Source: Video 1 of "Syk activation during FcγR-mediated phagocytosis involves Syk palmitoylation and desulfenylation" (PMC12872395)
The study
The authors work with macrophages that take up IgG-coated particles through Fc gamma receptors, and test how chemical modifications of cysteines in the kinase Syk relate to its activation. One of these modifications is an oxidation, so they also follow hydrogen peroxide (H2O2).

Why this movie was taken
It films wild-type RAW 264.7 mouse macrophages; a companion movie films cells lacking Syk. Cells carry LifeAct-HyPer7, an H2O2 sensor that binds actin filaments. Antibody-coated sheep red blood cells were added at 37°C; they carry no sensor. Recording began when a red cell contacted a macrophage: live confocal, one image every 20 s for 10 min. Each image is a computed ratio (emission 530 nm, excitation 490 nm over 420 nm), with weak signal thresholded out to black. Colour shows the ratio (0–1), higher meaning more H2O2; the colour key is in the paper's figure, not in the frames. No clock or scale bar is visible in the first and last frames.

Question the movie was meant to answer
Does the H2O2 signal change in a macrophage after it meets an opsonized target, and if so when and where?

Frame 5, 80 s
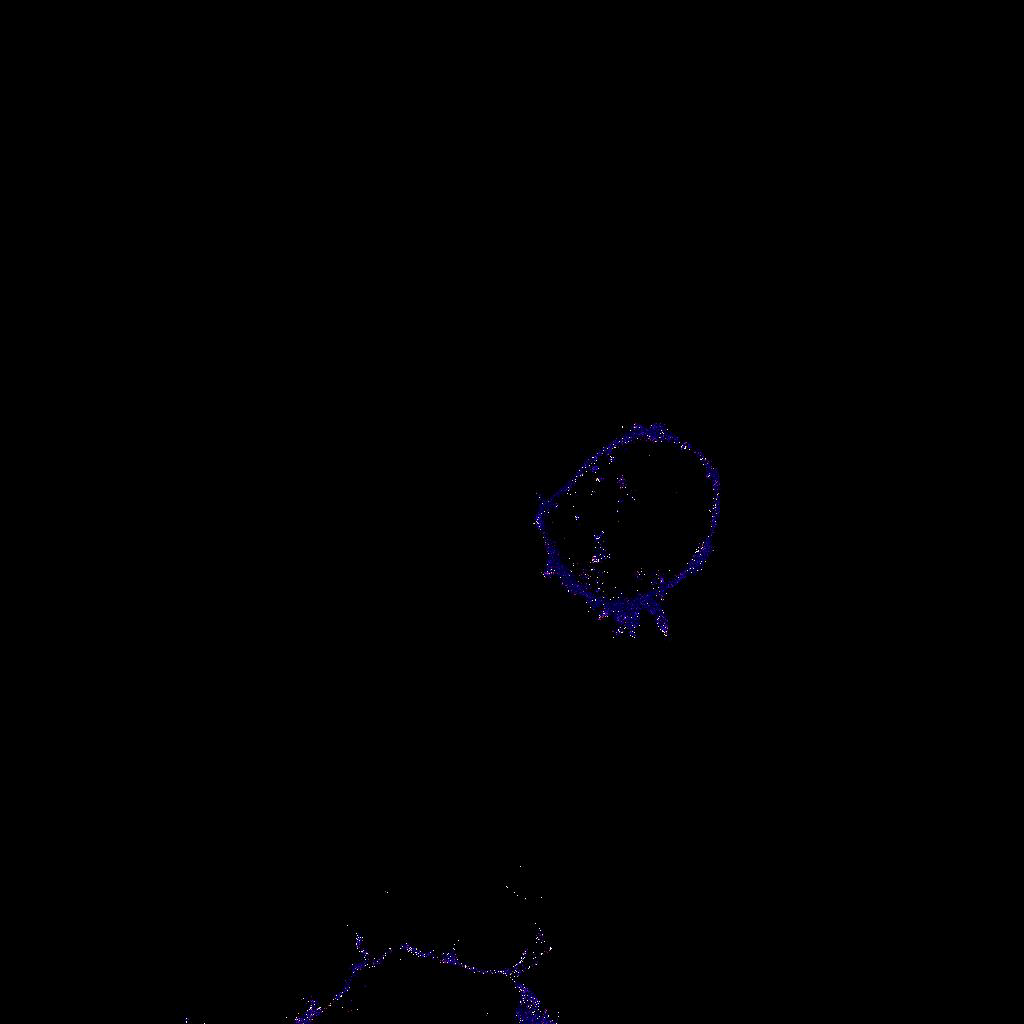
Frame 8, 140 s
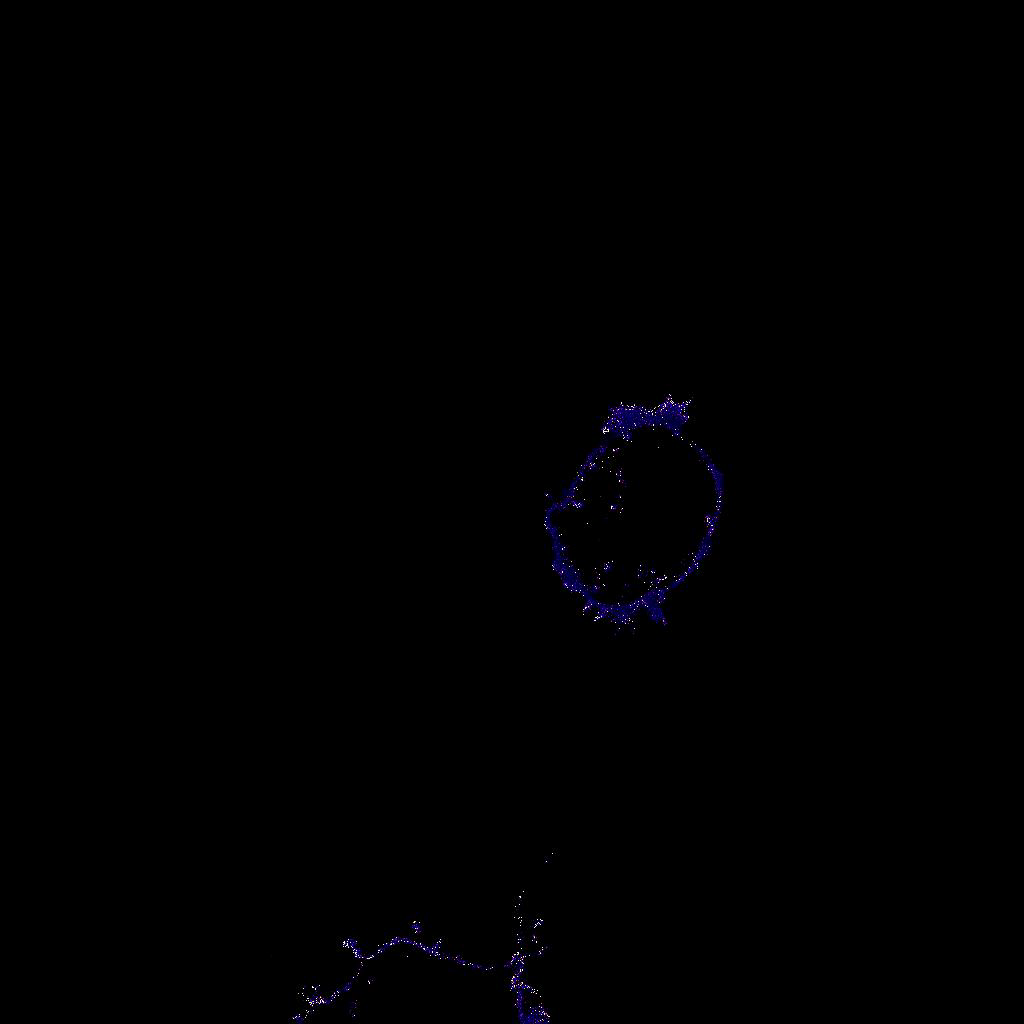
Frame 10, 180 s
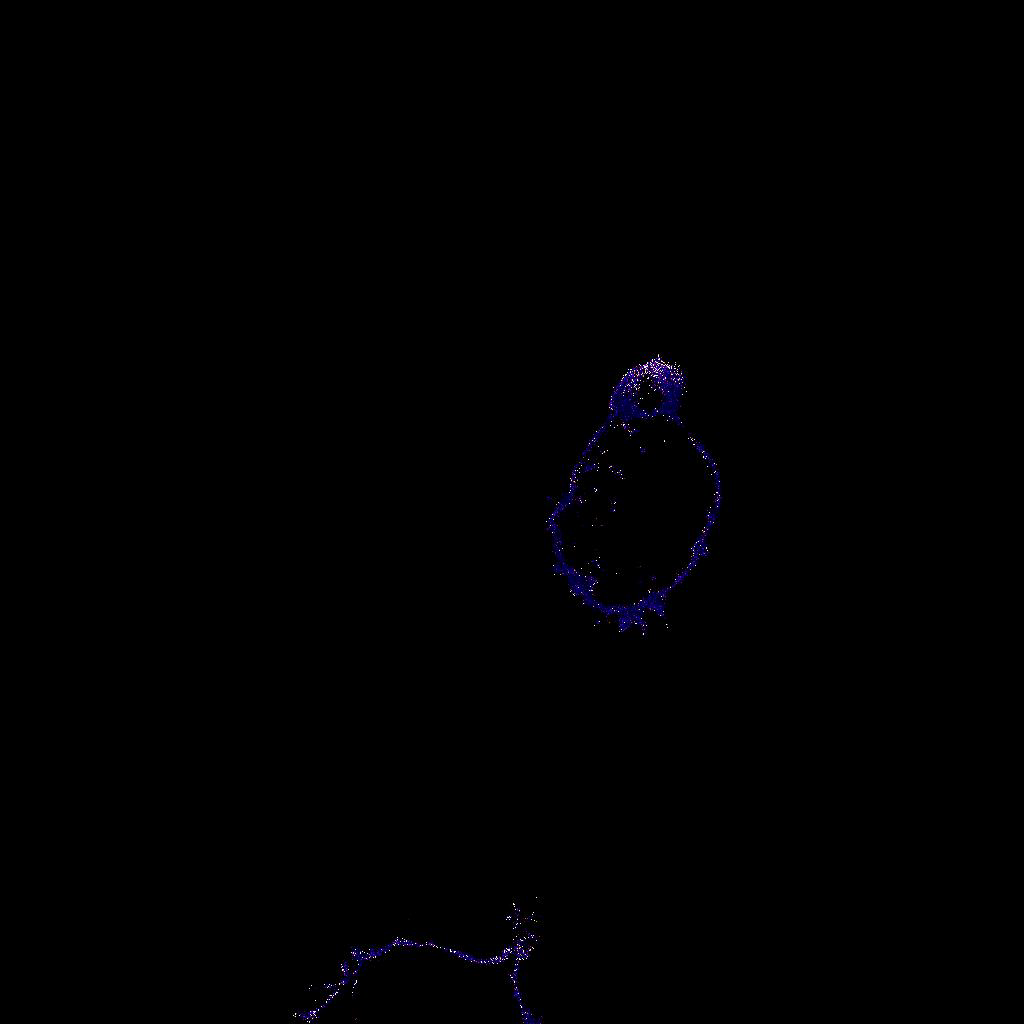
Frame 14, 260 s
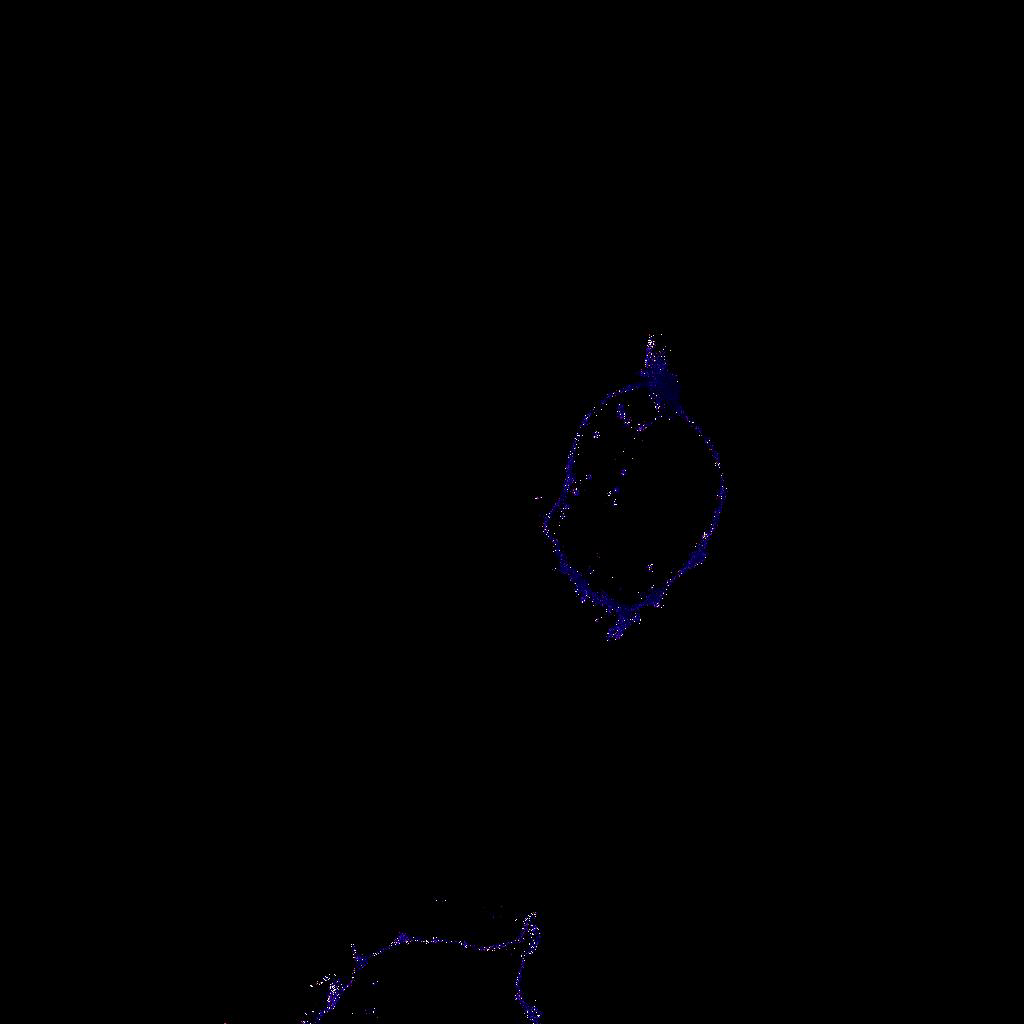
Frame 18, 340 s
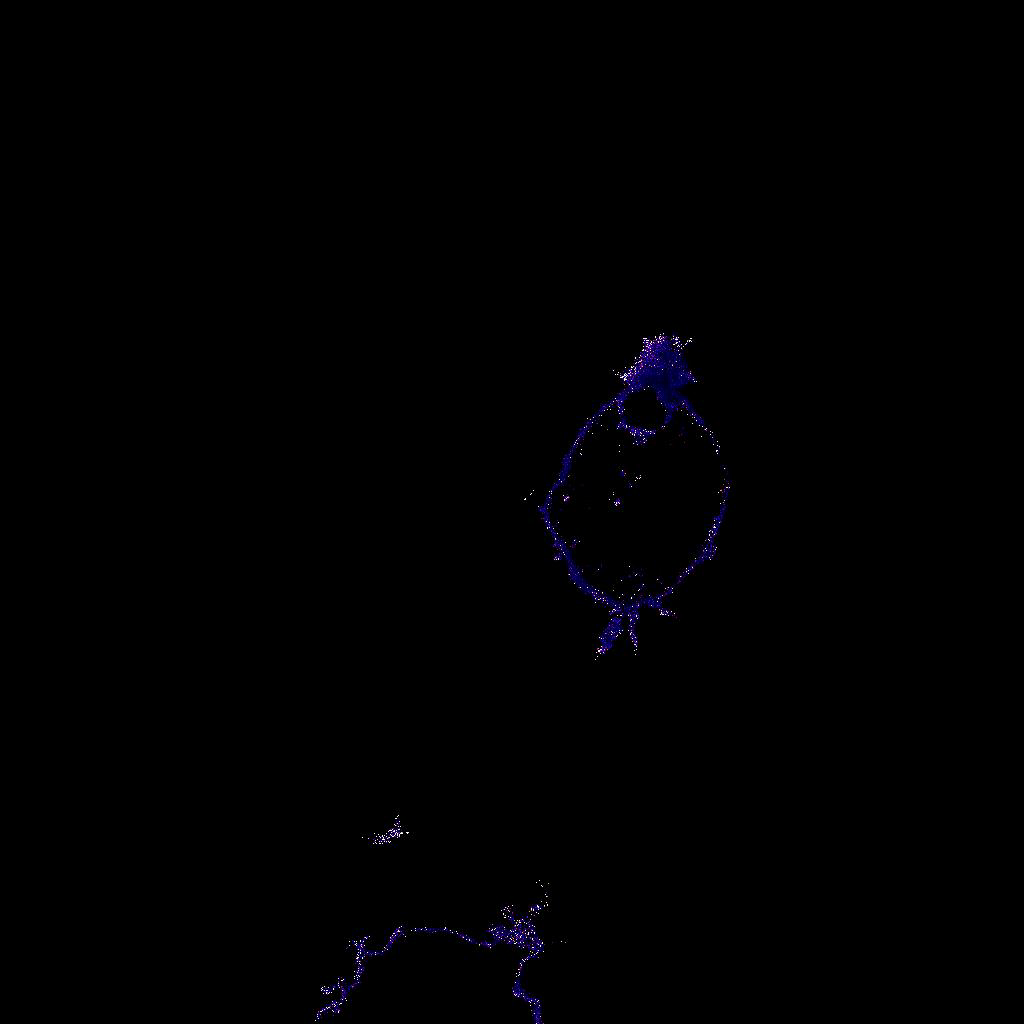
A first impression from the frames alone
HyPer7 rise confined to the advancing rims at cup closure, gone within about 40 s. Frames: at 140 s the actin platform is mostly low. At 160 s high values fill the outer parts of both arms, at 180 s they form a graded band over the closing cap with mid-range values too, and by 220 s they are nearly gone, while the base stays low. Knowledge: NOX2 is usually discussed at the phagosome membrane, so a tip-first pattern is not what a simple phagosomal source predicts, and reduction of HyPer-type sensors in cells often takes minutes. Inference: H2O2 may be made at the zippering rim, with the fast fall due to actin and sensor turnover rather than slow reduction. Alternatively, the rims may move between the two excitations and create a false high ratio.

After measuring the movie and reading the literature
Bright phagocytic-cup rims: probably mostly a ratio artefact
In the one engulfment filmed, the apparent hydrogen peroxide burst at the rims of the closing cup is made largely of scattered pixels at the top of the colour scale, probably a ratio artefact of weak or moving signal, although a small real rise at the advancing tips cannot be excluded.

Limits first: this is one engulfment in one macrophage, and the movie holds only finished ratio images. Raw 490 and 420 channels, an insensitive sensor or swapped excitation order would decide the cause; none is available.

As the macrophage wraps its first red cell, the outer arms and then the closing cap look bright while the base stays blue. The authors report the timing, H2O2 starting at 160 s and vanishing after 200 s, and Fig 7 shows those frames. The first reader added that the rise is in the advancing rims.

What is seen supports the location. Near-maximum pixels make up 14.8 and 17.7% of the cup's upper third at 160 and 180 s, against 1.6 and 2.9% of its lower third, a contrast strongest at 120-180 s. But it is not a graded signal. Values are nearly all low or near maximum, two thirds of bright patches are single pixels, their neighbours are close to baseline, and the non-saturated ratio is flat from 120 to 220 s. The tip-to-base difference in non-saturated pixels is present in 23 of 24 frames, so it does not mark closure. Bright speckle also returns at 340 and 440 s.

I think the cause is mostly artefact, which is inference. In all five regions compared, bright pixels are commonest where the mask is sparse, as expected when a near-zero denominator follows thresholding (Methods; toy model). False edge gradients of this sort are published (PMC8418531).

Several measurements resist that. Equally filled areas differ greatly between objects, from 0.4% in the Syk-null cell to 20% in an isolated ruffle. After matching local coverage and variability, the cup still has about 1.5 times the expected bright pixels in three of three frames at 140-180 s, and none extra at 200-220 s. Matching newly occupied pixels cuts this to 1.3-1.4-fold, and already-occupied pixels show no detectable excess. So the extra signal sits on the advancing front. Weak signal, movement between the two excitations, and a real tip source all predict this. The neighbour cell cannot exclude motion, because its outline also changes.

Biological precedents point both ways: HyPer7 flashes occur at epithelial protrusions (PMC12297405), whereas NOX2 accumulates at phagosomes only after sealing in neutrophil-like cells (PMC7751761). I judge about 80% artefact of noise or motion and 20% some real rise. H2O2 production at the zippering rim is not shown.

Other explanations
1. Movement between the two excitations (about 20% as main cause). FOR: newly occupied cup pixels at 140-200 s are whiter than stable ones at equal coverage (densest class 11.7 v 2.2%), and the cup gains 28% new pixels per frame at 140-180 s. In the neighbour the difference is smaller (14.5 v 11.4% at coverage 0.3-0.5). AGAINST: the neighbour cell is white throughout; but its mask also changes (median 12% new pixels per frame), so it is not a stationary control. 20 s frames cannot resolve motion between excitations and the excitation order is not stated.

2. Real transient H2O2 at advancing tips (about 20%). FOR: excess at 140-180 s ending by 200-220 s; it sits in newly occupied pixels, which is where a tip source would also be; Syk-null has fewer white pixels. AGAINST: flat non-white mean, near-baseline neighbours, bimodality, non-white tip gradient in 23 of 24 frames. Excluding newly occupied pixels also excludes the rims, so a check does not refute it.

3. Later real events at another red cell (440 s). Fig 7 DIC shows a bright body, probably a second red cell, above the engulfed one. Possible, but no DIC is given for those times.

4. Fast actin or sensor turnover explaining the fall. Untested; no non-white rise and fall requires it.

5. Codec or display artefact. Unlikely as main cause: Fig 7 shows the same bright cap.

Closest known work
- PMC12872395 (source, opened): same event and timing; no rim-base analysis.
- PMC8418531 (opened, passages), nearest for the explanation: dividing weak signals makes false ratio gradients at cell edges. Same mechanism proposed here; differs in sensors (FRET-type) and cells.
- PMC12297405 (opened, passages), nearest for the biology: HyPer7-MEM shows 1-2 min H2O2 flashes at protrusions of epithelial cells, attributed to DUOX2, with an insensitive-sensor control. Differs in cell type and oxidase; no phagocytosis.
- PMC7751761 (opened, passages): NOX2 is not enriched at the phagosome before sealing and rises about 1 min after closure in PLB-985 cells; measures protein location, not H2O2.
- PMC3660327 (abstract only): p47phox-roGFP reporter.
What is left as new: only the untested possibility of a tip-located H2O2 rise in a phagocytic cup.

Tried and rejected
- Wrong crop coordinates came back black; redone in checks.
- Distance-from-body gradient failed on the cup at 140, 160, 220 s; replaced by height bands and thirds.
- The idea that the neighbour cell is a stationary control was tested and rejected: median 12% new pixels per frame.
- The idea that coverage alone explains the speckle was rejected: 140-180 s excess and large differences between objects at equal coverage.
- Dense-pixel white fraction at 180 s was 5.3% (CI 2.8-8.0) v 2.2% at 140 and 160 s and 1.1% at 220 s: against a pure coverage account.
- Some later frames (e.g. 260 s, 0.66-fold) have fewer whites than expected, so the matching model is imperfect.
- Ten searches gave no paper on rim-confined H2O2 in phagocytic cups; titles and abstracts only.

